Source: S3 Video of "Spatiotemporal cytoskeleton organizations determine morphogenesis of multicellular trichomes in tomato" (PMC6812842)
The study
Tomato trichomes (leaf and stem hairs) are files of several cells growing out from the epidermis. The authors measure trichome shape, image actin and microtubule markers live in stably transformed plants, and use mutants and drugs to ask what each cytoskeleton does in shaping trichome cells.

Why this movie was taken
It belongs to a time-lapse series on actin at trichome initiation, the one-cell stage and the four-cell stage. This one shows a four-cell, type II (non-glandular) trichome, chosen as an intermediate stage of development. The plant is tomato, cultivar Micro-Tom, expressing Lifeact-eGFP from the 35S promoter, with no drug treatment described; green marks actin filaments. Single panel: the wide basal cell is at the bottom and the narrow top cell at the upper end. Confocal stacks of 58 z-slices, 1 µm apart, apparently shown as projections; 20 time points, about 76 s apart by the printed clock, covering about 24 min. Scale bar 50 µm.

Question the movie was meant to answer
How do actin filaments behave over time in the different cells of the trichome, and does this depend on their orientation?

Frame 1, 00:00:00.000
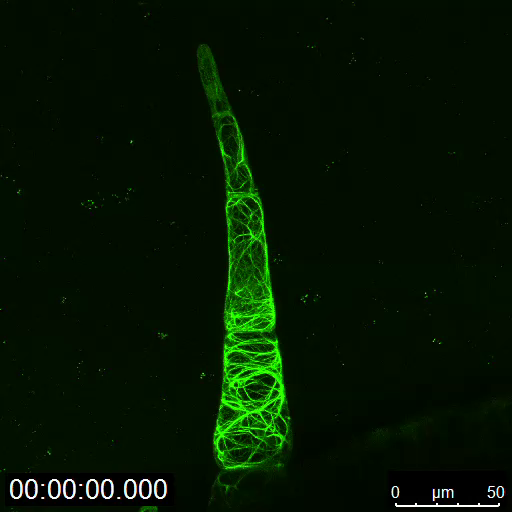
This tomato leaf hair is a single file of four living cells standing on the epidermis, each joined to the next by a cross-wall. Inside each, actin filaments form a network beneath the plasma membrane and in cytoplasmic strands around the vacuole. In plant cells generally, crosslinkers gather filaments into bundles that serve as tracks for myosin-driven streaming and vesicle delivery to the expanding wall, while single filaments turn over within seconds to minutes. Lifeact-eGFP reports where filamentous actin lies; the time series asks whether its persistence differs between cells and between transverse and longitudinal arrays.

At the start, actin organisation is graded along the hair. The basal cell holds thick transverse and oblique bundles, some looping around an open area that may be a nucleus or vacuole. The second cell is mixed: crowded transverse filaments just above its lower cross-wall, giving way to finer oblique and longitudinal ones. The third cell has a sparse, mainly lengthwise or oblique network, and the narrow tip cell only faint, roughly lengthwise actin. The older, wider cells have probably built more bundled actin, though lower reporter level or a thinner cell could also dim the tip. Stability cannot be judged from one time point.

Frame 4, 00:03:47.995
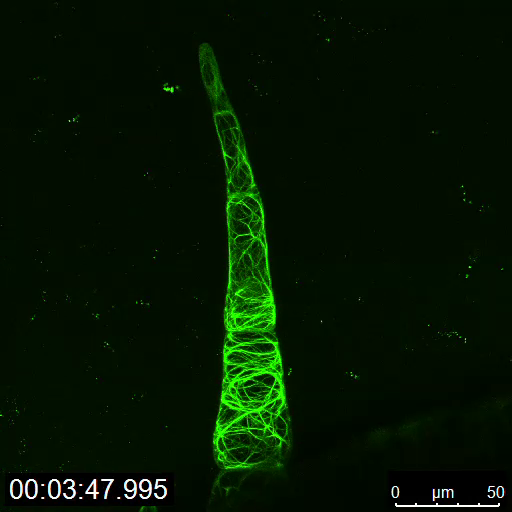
Over nearly four minutes, the hair remodels its finer actin while keeping its heavy bundles. In the basal cell, the transverse bundles below the upper cross-wall and the thick oblique bundles lower down hold their positions, while the thinner filaments within and beside the looped area shift and reconnect. The second cell likewise keeps its transverse band above the lower cross-wall and a branched junction higher up, but the fine oblique and lengthwise filaments between them are redrawn. The third cell changes about as much: the open loop in its upper half fills with crossing strands.

Crosslinking probably makes thick bundles durable; in Arabidopsis epidermis most single filaments last under 30 s, while bundles remodel more slowly [PMC3426786]. Because the heavy oblique bundles hold as well as the transverse ones, persistence so far follows thickness at least as closely as orientation. The tip cell's filaments are too faint to judge, but its apex moves outward by roughly half a micrometre while the two lower cross-walls stay put. Slow extension of the upper hair, or slight straightening, may therefore accompany the remodelling.

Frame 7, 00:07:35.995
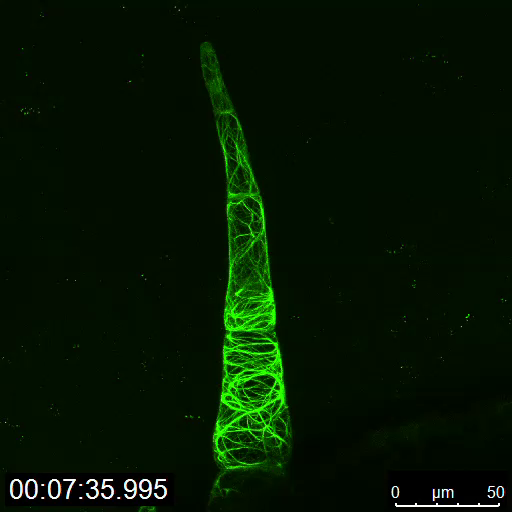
The hair keeps its bundled actin scaffold for another four minutes while finer networks are rebuilt in the tip cell, the third cell and the middle of the second. In the basal cell, the transverse bundles, the ring around the open area and the thick oblique bundle below it all persist. Thin strands crossing the ring are rearranged, and a small loop becomes clearer on its flank. Because that oblique bundle lasts as well as the transverse ones, bundling probably contributes to stability, not orientation alone.

The second cell offers the better comparison, with several arrays in one cytoplasm. Its lower transverse band survives, but so does the branched junction higher up; between them fine strands are redrawn and oblique strands running from the junction to the opposite flank become prominent. The third cell replaces its upper mesh with mostly lengthwise strands converging on a fork above its lower cross-wall. Even the tip now shows change, as its oval clear area gives way to fine crossing filaments. Severing and regrowth, or streaming and vacuole movement, could each do this; 76-second sampling cannot distinguish them.

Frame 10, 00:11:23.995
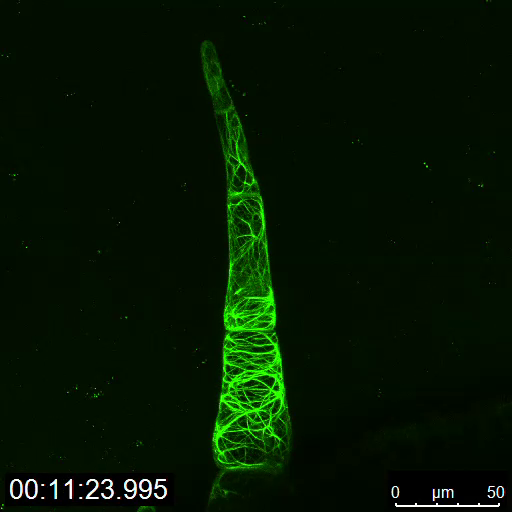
The hair's bundled actin now proves durable but not fixed: heavy bundles rearrange over minutes, while thin strands can change between successive time points. In the basal cell, the ring around the open area loosens as its upper arc splays into several strands and the small flank loop is lost among crossing filaments. The thick oblique bundle beneath and the transverse array under the upper cross-wall remain recognisable. Gradual unbundling, or bundles sliding apart under myosin pull, could explain the splaying.

The second cell keeps its lower transverse band, whose upper edge becomes a straighter bundle. Above it, the oblique strands still run from the branch point to the opposite flank, joined by shorter lengthwise strands fanning from the same place, so this junction probably acts as a longer-lived node. The third cell turns over fastest, filling with looped, crossing strands, yet the apex of its fork stays in place as a crossing point. In this interval the second cell's transverse band keeps its pattern hardly better than the oblique and lengthwise strands above it, so junctions and bundling matter here at least as much as orientation.

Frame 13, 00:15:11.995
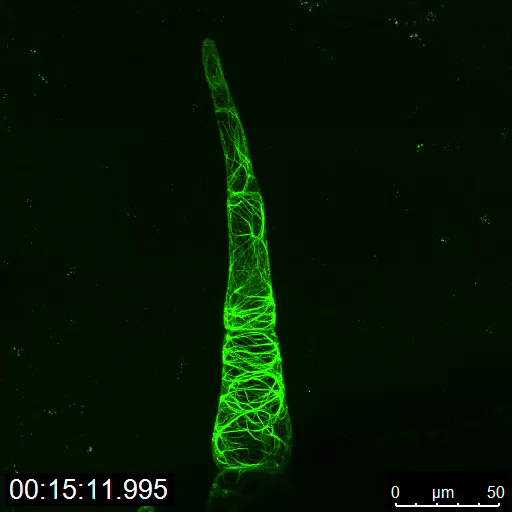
The second cell keeps its actin anchored at a few lasting sites while the strands between them are remodelled. The branch point beside its flank survives another four minutes, supporting its role as a node, and a curved bundle now joins it to the flank below. The small ring above it lengthens over successive time points into a lens-shaped gap, the thick strands fanning below thin into finer ones, and oblique strands multiply beneath the upper cross-wall. An organelle pressing strands apart, or filaments zippering together, could shape such a gap; the actin marker alone cannot say.

The transverse band also persists. Its straight upper bundle remains attached at one side wall, shortening only slightly, while tilted, curved strands below it converge on bright foci near both side walls. Transverse actin therefore lasts as an array while many of its strands change, perhaps because its ends are held at the cortex.

The basal cell retains its ring and thick oblique bundle, so lasting actin is not exclusively transverse. The third cell again changes most: its upper strands become more lengthwise, while below its mid-cell crossing point curved strands still enclose a loop reaching the lower cross-wall.

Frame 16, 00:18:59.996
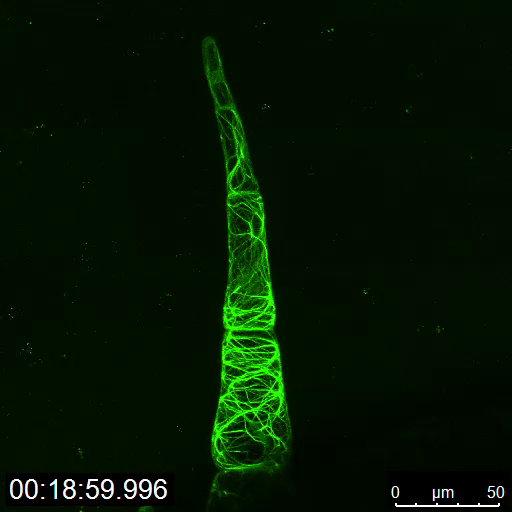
The basal cell starts to rebuild its upper transverse actin, its largest change so far. The array under the upper cross-wall still spans the cell, but its member strands are exchanged: an arched bundle flattens and the strands beneath it regroup, while the ring and the thick oblique bundle keep their layout. Lower down, strands clear from a rounded space beside a patch of diffuse signal. Vacuole or cytoplasm movement may push them aside, though depolymerisation could also thin them. The diffuse patch keeps its brightness and hangs among actin strands, so it may be cytoplasm around, or including, the nucleus.

The tip cell's mid-cell patch of diffuse signal, already present at the start, becomes sharply bounded between two clear areas, perhaps a cytoplasmic bridge or nucleus. Its apex advances by a little under a micrometre.

The second cell's branch point and flank bundle survive, and the lens-shaped gap gains a clearer outline. Its transverse band stays anchored at both sides as individual strands shift. The third cell gathers its crossing strands into a thicker lengthwise bundle, which then ends in a teardrop loop near the lower cross-wall. Neither transverse orientation nor bundling alone therefore fixes actin in place.

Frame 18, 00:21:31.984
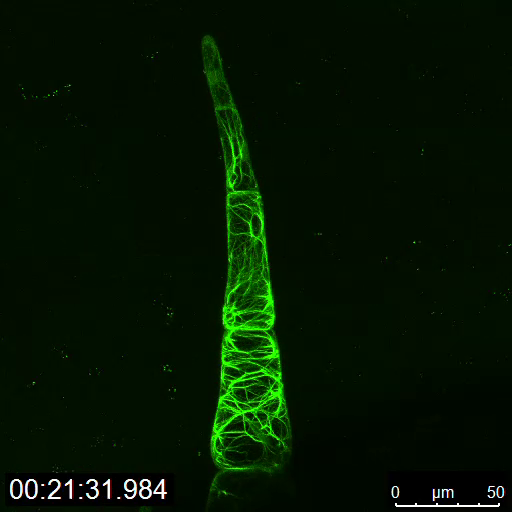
The hair now loses part of its most durable actin, and it loses it from the transverse arrays. In the basal cell, strands under the upper cross-wall part around an oval opening that widens about fourfold, to roughly 60 square micrometres, leaving thicker bundles at its borders. Lifeact signal falls by nearly a fifth in this array and by about 15% in the second cell's transverse band, but holds steady in the second cell's middle, the third cell and the tip, so general fading cannot explain it. Net disassembly is likely, with zippering or displacement by a vacuole perhaps shaping the opening. The central ring and the thick oblique bundle lower down keep their layout while thinning.

In the second cell, the straight strand topping the transverse band shortens to a stub on one flank, then a curved oblique strand lengthens from the other. The bright foci at both side walls remain, which supports cortical anchoring. The lens-shaped gap, branch point and flank bundle persist.

The third cell resolves its thick bundle into nearly parallel lengthwise bundles while the teardrop loop shrinks, so its actin stays lengthwise even as individual strands are replaced.

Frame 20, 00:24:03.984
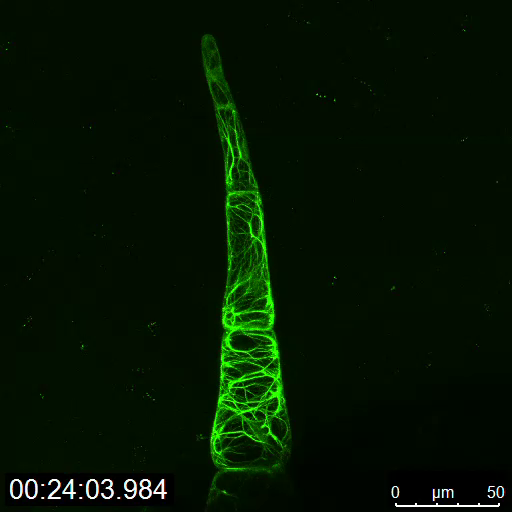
The basal cell turns part of its transverse actin into a closed loop while its transverse arrays go on thinning. The opening under its upper cross-wall rounds off along one flank, then gains a nearly continuous rim as the strands inside largely clear. Filaments probably zippered together around a vacuole lobe or organelle, though the marker does not show what fills the space. Lower down, the long-lived thick oblique bundle thins at both successive time points and is almost gone in its middle stretch at the end, while the central ring remains.

The second cell still has an anchored transverse band, with one bundle running from a small ring at one side wall to the other, but its Lifeact signal is now about a quarter below its level five minutes earlier. Actin in the middle of the same cell, and in the two cells above, has not dimmed, so the loss is local. Its branch point and lens-shaped gap last. The third cell loses its teardrop loop as its lengthwise bundles spread apart and branch.

Over 24 minutes, transverse arrays outlasted many individual strands but then weakened, while the third cell's mostly lengthwise actin was repeatedly redrawn. Cell identity, thickness and anchoring vary along with orientation, so orientation alone is not proven to set stability.

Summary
The tomato hair is a file of four living cells, each with an actin network that probably guides streaming and vesicle delivery. Lifeact showed it graded along the hair: thick transverse and oblique bundles in the basal cell, a transverse band beneath finer oblique strands in the second, sparse lengthwise or oblique actin in the third, and faint actin in the tip.

From 0:00 to 7:36, heavy bundles held while thin strands were redrawn. By 11:24 the basal ring's upper arc splayed, and by 15:12 the second cell's band was shifting strand by strand between bright foci near its side walls. From 15:12 to 19:00 the basal cell exchanged many strands of its upper transverse array, and the third cell gathered a thick lengthwise bundle with a teardrop loop. From 19:00 to 24:04 the transverse arrays of both lower cells lost about a quarter of their Lifeact signal, the basal array opened into a rimmed oval, and the basal oblique bundle thinned. Scaffolds thus outlasted many of their parts, probably through bundling and anchoring, but were not permanent.

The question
The movie answers partly. Actin behaviour depends on the cell: over 3.8 min the third cell keeps its pattern least (mean correlation about 0.53), the middle of the second cell is next (0.62), and the second cell's lower band and the basal arrays keep it best (0.74 to 0.82). Within the second cell, the transverse band outlasts the fine strands just above it, which fits slower turnover of transverse actin.

Exceptions matter. The second cell's branched region is as persistent as its transverse band (both 0.76), the basal oblique bundle lasts beyond 19:00, and a crossing point in the third cell holds from about 5:00 to 14:00. The basal upper transverse array persists less over the whole movie than the ring and oblique bundles below it. After 19:00 the transverse arrays dim while the second cell's middle and the upper cells do not. Orientation covaries with thickness, anchoring and cell identity, and one hair without filament tracking cannot separate them.

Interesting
1. The upper hair seems to extend. The tip advances steadily, about 5 µm from 0:00 to 24:04 (0.2 µm per minute), with apparent lengthening of about 2 µm in the third cell, 1.6 µm in the tip cell and 1 µm in the second; the basal cell changes little. Growth near the tip could accompany its dynamic actin, but straightening or tilt could mimic it. Confidence is moderate for the advance, low for growth; measure cell lengths in 3D with wall or surface landmarks.

2. Actin repeatedly rims clear spaces: the second cell's lens-shaped gap (from about 13:00) and the basal oval, which grows from about 15 to over 80 µm² between 19:00 and 24:04. Bundles may cage an organelle or vacuole lobe. The rims are clear, the contents unknown; co-image nuclear and tonoplast markers, then test whether myosin inhibition stops the openings forming.

3. The second cell's transverse bundles end at side-wall foci, one a small ring by 21:32, and foci remain while the band between them thins. They may be cortical anchors. Confidence is moderate for the foci, low for anchoring; laser-cut bundles to test tension, and co-image microtubules and candidate linkers such as formins. The late local loss of transverse actin could be developmental or a response to imaging; repeat with sparser illumination.

